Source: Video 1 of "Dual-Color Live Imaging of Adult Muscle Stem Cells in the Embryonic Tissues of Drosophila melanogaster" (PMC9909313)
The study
A methods paper on filming adult muscle precursors (AMPs), the muscle stem cells of Drosophila, in living embryos together with the tissues around them. AMPs are specified from mesodermal lineages at embryonic stage 12 and stay undifferentiated through embryonic and early larval life.

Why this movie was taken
It shows newly formed AMPs in a living M6-gapGFP embryo. GapGFP labels cell membranes and is driven directly by the M6 enhancer, without GAL4, to mark AMPs (green). Only green is seen here; no red muscle marker is visible. The protocol mounts dechorionated embryos with a lateral side against the coverslip, under halocarbon oil, for confocal z-stacks (Leica SP5) rendered in 3D in Imaris. Single view; the top-right inset is a small overview of the rendered volume. Scale bar 30 µm. The printed clock runs from 0:00:00 to 0:00:35, about 1 s per frame; this may be a software default counting time points, as the real interval and the exact stage are not stated.

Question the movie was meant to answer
What do the shape, outline and position of the labelled cells do over time in the living embryo?

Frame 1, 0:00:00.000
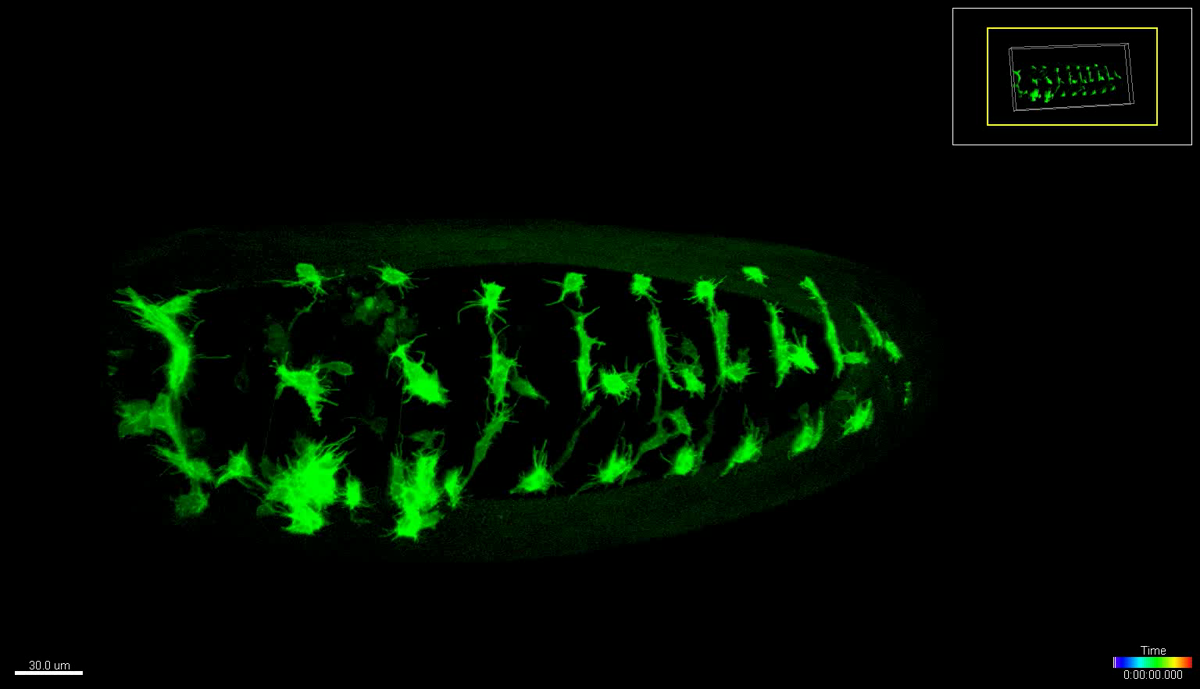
Adult muscle precursors (AMPs) are the reserve cells of the embryonic mesoderm. Other work shows that they arise when muscle progenitors divide asymmetrically: the sibling that keeps Notch signalling active stays undifferentiated and does not fuse, while its sister founds a larval muscle. M6 is a Notch-responsive enhancer, so gapGFP reports this identity and, by labelling membranes, outlines even thin processes.

The AMPs are already specified and laid out segment by segment, with the head probably toward the broader end and the germ band apparently retracted. Each abdominal hemisegment repeats a sparse pattern: a small dorsal cell, an elongated dorsolateral-to-lateral group and a ventral cell, matching the six AMPs per abdominal hemisegment described elsewhere. Two thoracic segments instead carry dense ventral clusters, probably the larger pools associated with leg primordia.

The cells are not smooth and resting. They bristle with filopodia-like spikes, and longer processes run dorsoventrally between groups, in places forming near-continuous chains; in the thorax some are only faint threads. These could be remnants of earlier contact or newly extended links, which one frame cannot distinguish. Dimmer, rounder cells may have weaker or residual M6 activity, or lie deeper. The movie will test whether the protrusions are dynamic and whether the cell bodies move or hold position.

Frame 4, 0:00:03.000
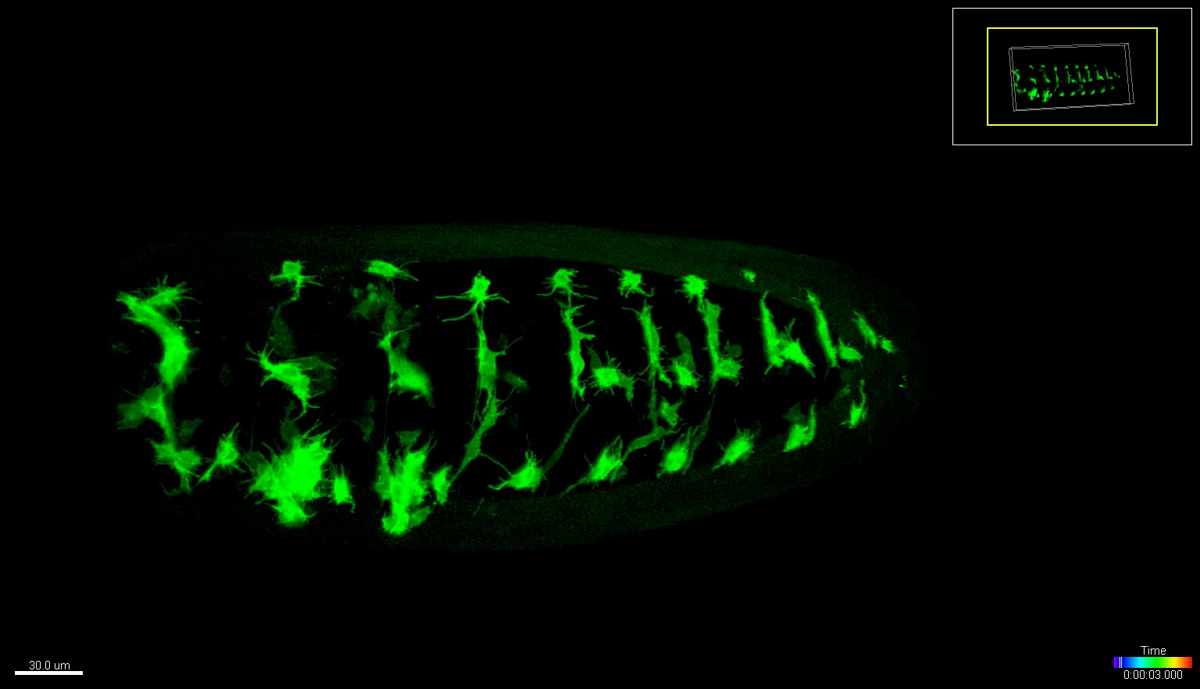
The AMPs hold their places while their surfaces are constantly remodelled, so the spikes are active protrusions and not fixed outlines. The dorsal cell of the first segment behind the thoracic clusters spreads long filopodia to both sides. A nearby ventral AMP extends a longer process toward the head and becomes bridged to the oblique spindle cell above it by a thin side branch, so contacts also form between neighbouring groups. Actin polymerisation and retraction probably drive this, letting the cells sample surrounding muscle, epidermis or nerve. Such large changes fit minutes better than seconds, supporting the clock as a count of time points.

All groups shift headward, but not equally: the thorax moves about 5–8 µm and the tail groups about 4 µm, so the pattern is already starting to lengthen. This is tissue movement, perhaps with some embryo drift, not individual migration. The faint thoracic threads from lateral AMPs to ventral clusters persist, so they are lasting links, though their origin remains open.

One lateral thoracic AMP appears to lose its spikes and dim, then partly brightens. Lateral AMPs in the next two segments blur and dim at the same time points, so a brief focus or movement problem explains this better than withdrawal of filopodia; no division is visible.

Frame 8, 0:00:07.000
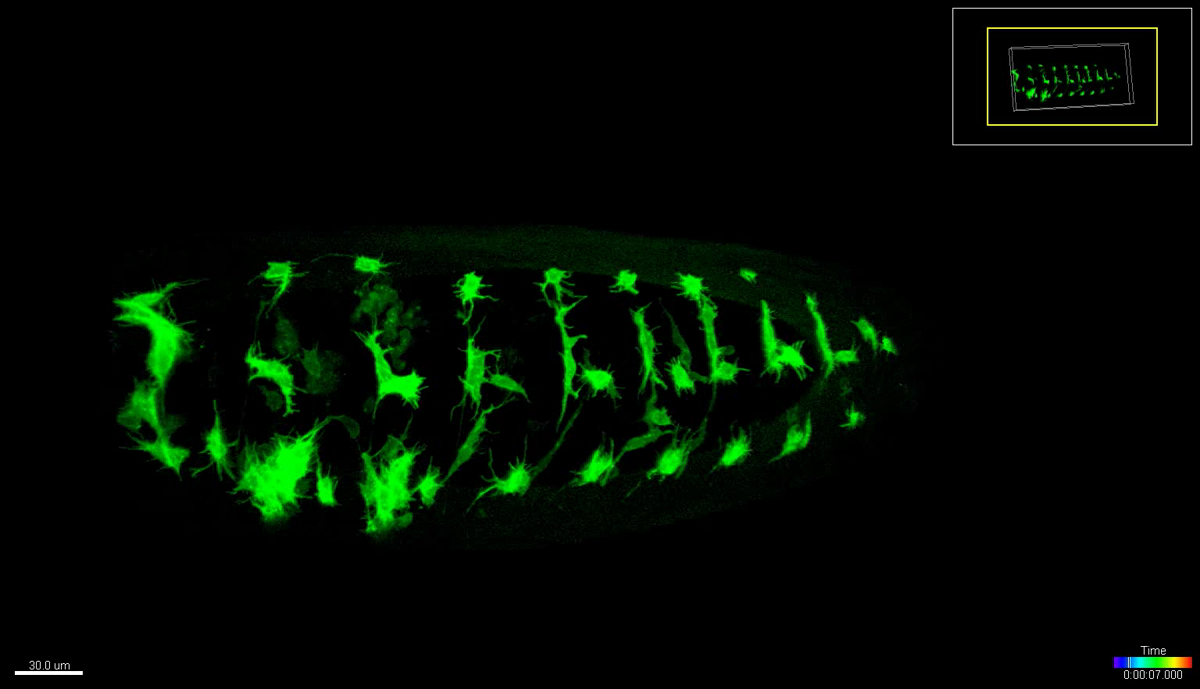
The AMPs keep turning over contacts rather than building a fixed network. In the first segment behind the thoracic clusters, the dorsal AMP pulls in its long side filopodia and becomes a compact star, while its thick link to the lateral AMPs thins until a gap opens; the link below also weakens, and the brief bridge from spindle cell to ventral AMP parts. One segment back, the dorsal-to-lateral chain stays joined and its ventral end lengthens, whereas in the segment behind that the dorsal AMP has also lost its link. Neighbouring segments therefore gain and lose contacts independently. The more posterior thoracic dorsal AMP sends a fine process headward, almost to its neighbour, so contacts are also sought along the body axis.

The lateral thoracic AMP that blurred is sharp and densely spiked from the next time point.

Thoracic groups move about 7 µm headward while the tail groups move only 1–2 µm. This graded shift suggests tissue stretching, not uniform drift or independent AMP migration. Dim, rounded cells near the thoracic AMPs change shape; they could be cells with residual M6 activity or macrophages carrying GFP debris.

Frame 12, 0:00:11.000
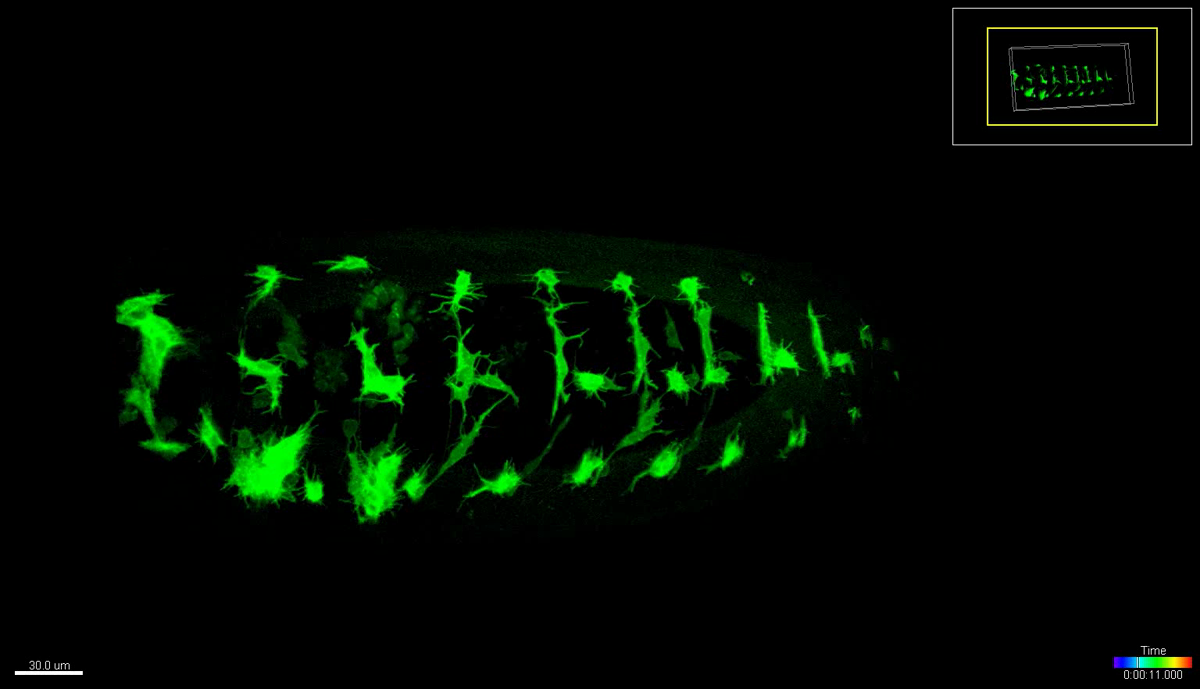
The AMPs are now rebuilding contacts they had lost, so these links are made anew by outgrowth and are not only remnants of earlier contact. In the first segment behind the thoracic clusters, the dorsal AMP sends forked filopodia toward the lateral group; the gap closes and one thicker strand remains. This resembles search and capture, with a successful contact probably stabilised while other branches retract. Two segments back, the dorsal and lateral AMPs also rejoin, and a dimmer cell stretches between the lateral and ventral groups.

The posterior thoracic dorsal AMP loses its long headward filopodium, then elongates and extends shorter processes along the body axis. Between the ventral thoracic clusters, a dim cell loses its visible link to the anterior cluster, rounds up and appears tethered to the posterior one. It could be a weakly labelled AMP or a macrophage.

The thorax moves another 5–8 µm headward and the tail much less, while the dorsal and ventral rows each shift by about 2 µm or less across the body axis and in no common direction. This gives no sign that the embryo is rolling and favours lengthening of the tissue. The hindmost tail cells dim in an on-and-off way, which fits cells leaving the imaged depth better than lost AMP identity.

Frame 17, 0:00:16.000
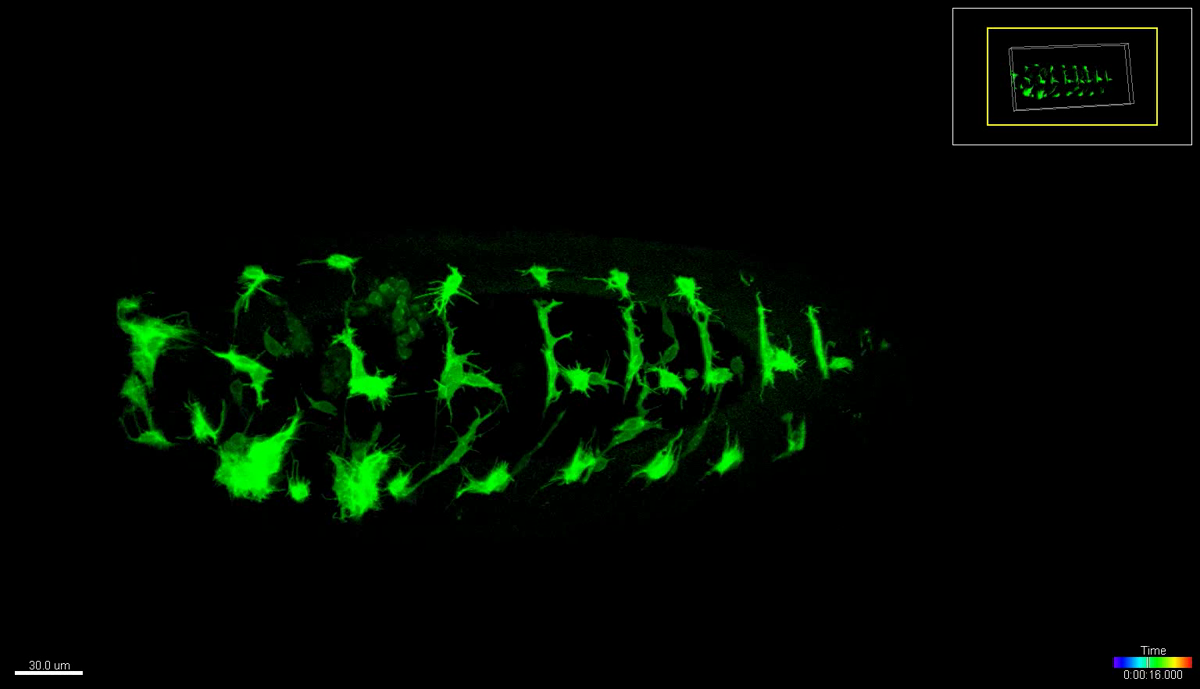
The AMPs keep redistributing their contacts, building some as others fail. In the first segment behind the thoracic clusters, the rebuilt dorsal-lateral strand thickens to its strongest around 0:14 and then begins to thin again. In the segment behind it, the dorsal-lateral link has opened, showing that a contact is not necessarily stable, whereas the lateral AMPs there draw together. In the posterior thoracic segment, the dorsal AMP, until now aligned along the body axis, drops a fine filopodium ventrally while the lateral AMP reaches up, so their tips nearly meet; this suggests that both partners search. The lateral AMP in front of them swings a long process headward.

The dim cell tethered to the posterior ventral cluster detaches, moves roughly 14 µm dorsally and becomes spindle-shaped. Such independent travel, unlike the anchored AMPs, favours a macrophage, though a weakly labelled mesodermal cell remains possible.

The bright AMP bodies otherwise keep their segmental order. Headward displacement is again largest in the thorax and negligible at the tail, so stretching of the tissue still explains it better than AMP migration.

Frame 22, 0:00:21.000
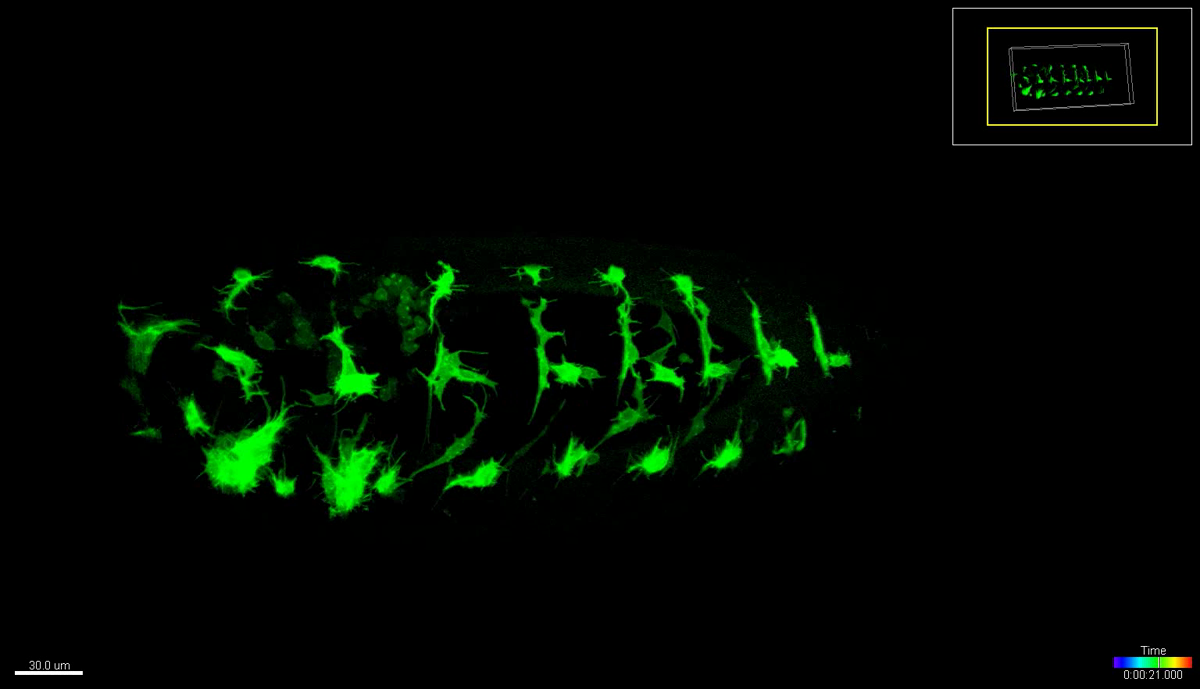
The AMPs are still exchanging partners, and thick processes do not guarantee a lasting join. In the first segment behind the thoracic clusters, the dorsal AMP trades its long headward filopodia for one thick, forked arm toward the lateral group, yet the strand that had joined them thins to a faint thread. The lateral AMP below lengthens a straight ventral process. The spindle cell under it switches its contact: a curved thread first ties it to the lateral AMP's body, then that thread parts while a second branch touches the lateral group's posterior tip. Actin-rich filopodia probably become biased and thickened where they find a partner, though neither adhesion nor a guidance cue is visible.

The posterior thoracic dorsal AMP withdraws its ventral filopodium without a lasting join and spreads along the body axis again. In the second abdominal segment, a dim cell or process beside the lateral AMP stretches tailward, reaches the next segment's group for about two time points and withdraws.

The detached dim cell slows and ends beside the posterior lateral thoracic AMP, which the tissue has carried headward to meet it. A dim cell between two mid-abdominal lateral groups spreads into a branched form. Both still fit macrophages, but weakly labelled mesodermal cells remain possible.

AMP bodies keep their segmental order as the thorax drifts about 6 µm headward. Head and tail cells fade, probably by leaving the imaged volume.

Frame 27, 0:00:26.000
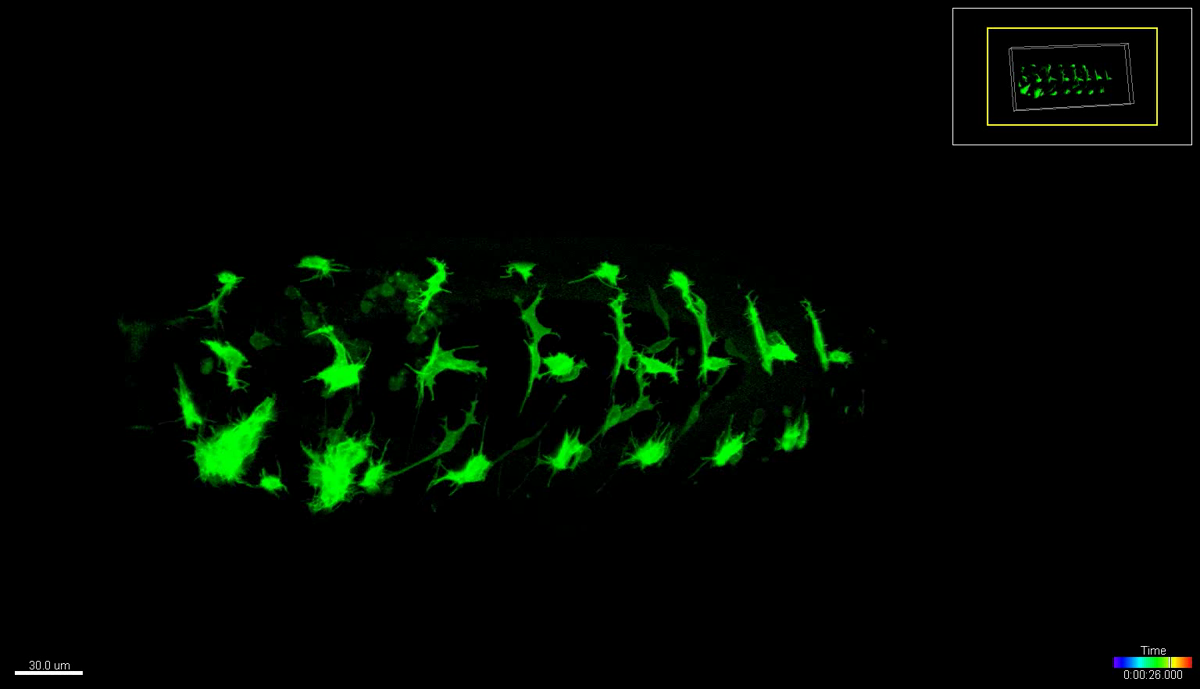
The AMPs are still testing contacts, and the new ones can be very brief. In the posterior thoracic segment the dorsal AMP drops ventral filopodia, and one nearly bridges to the upward process of its lateral neighbour. It is gone by the next time point, and the dorsal cell lies along the body axis again. Weak adhesion probably lets actin-driven retraction win.

Behind the thorax, the first segment's thick dorsal arm has not clearly joined the lateral group and now bristles with side filopodia. The curved link below has opened: the spindle cell's dorsal end is forked and free, while its ventral end still reaches toward the posterior thoracic cluster. That link was therefore not lasting. By contrast, the small AMP beside the anterior ventral cluster steadily lengthens dorsally into a spike.

One tail ventral AMP returns to its starting brightness, supporting depth change over lost M6 activity. The head group fades over several time points, losing its sharp outline beside the front edge of the imaged region, so leaving the imaged volume fits best. Thoracic groups drift another 6 µm headward, but the AMP bodies keep their segmental order.

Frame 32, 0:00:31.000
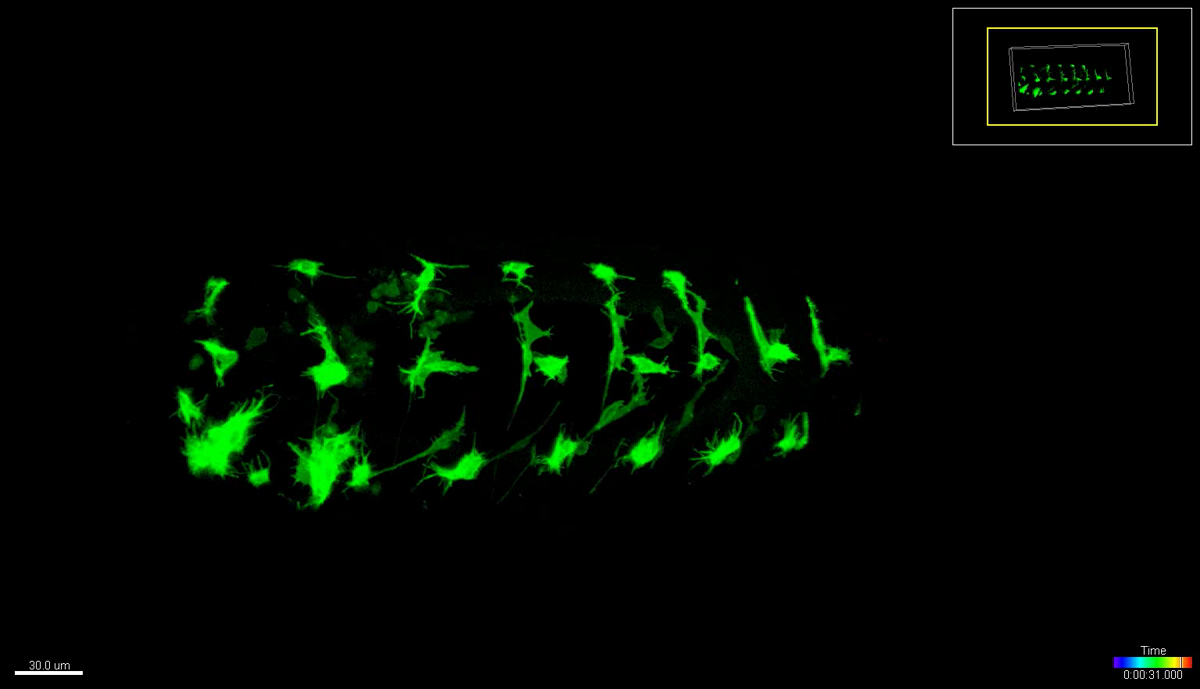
The AMPs are still exploring without settling on partners, and the first abdominal dorsal cell weakens the idea that its arm was committed. The end of its ventral arm splays into several thin filopodia without clearly joining the lateral group, while a long new filopodium grows tailward. The posterior thoracic dorsal AMP also extends a fine tailward process, so the dorsal row is again searching along the body axis. The lateral thoracic AMP briefly pushes out a straight headward filopodium, then withdraws it, probably for lack of stable adhesion.

Other processes persist. In the second abdominal segment, the dorsolateral AMP's ventral process lengthens, and the spindle cell keeps its ventral tether while its forked dorsal end resolves into a simpler taper.

The anterior ventral cluster's dorsal lobe frays into many filopodia. The spike beside it shortens, so its lengthening was not lasting, although this cell may be leaving the imaged volume as the thorax drifts another 5 µm headward. AMP bodies otherwise keep their segmental order.

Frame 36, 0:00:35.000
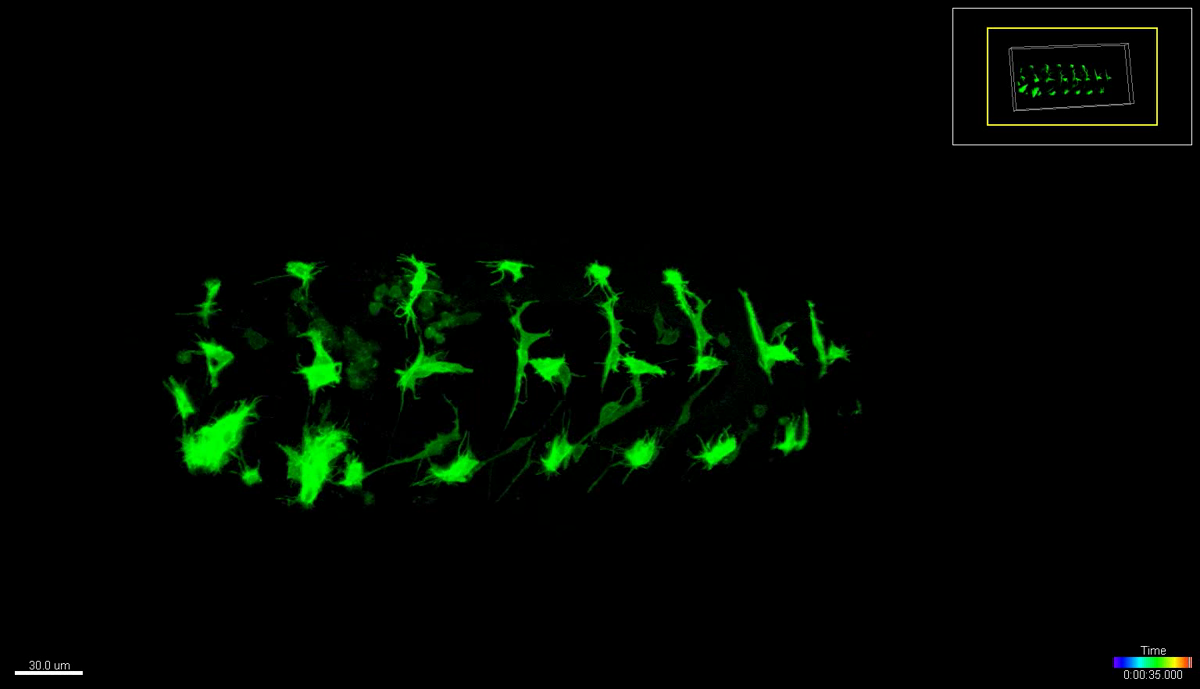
The AMPs are still searching at the end, and the contact written off earlier is attempted again. The first abdominal dorsal AMP withdraws its long tailward filopodium and extends its ventral arm, whose tips curl, while the lateral AMP below raises a thin process. They nearly meet, so both partners are reaching, although no stable join is visible. My doubt about this arm's ventral commitment was therefore too strong.

The spindle cell keeps its ventral tether but sends a fine, curved dorsal thread toward the lateral group, then partly retracts it. The posterior thoracic dorsal AMP swaps its tailward filopodium for a headward one. The spike beside the anterior ventral cluster lengthens again, arguing against simple loss from the imaged volume.

Thoracic bodies drift another 3–4 µm headward while the tail hardly moves. Throughout the movie, AMPs remodel their outlines but keep their segmental order, with no clear division or fusion. This probably reflects anchored cells sampling their surroundings through actin-driven protrusions; labelling muscle and nerve would reveal what they touch.

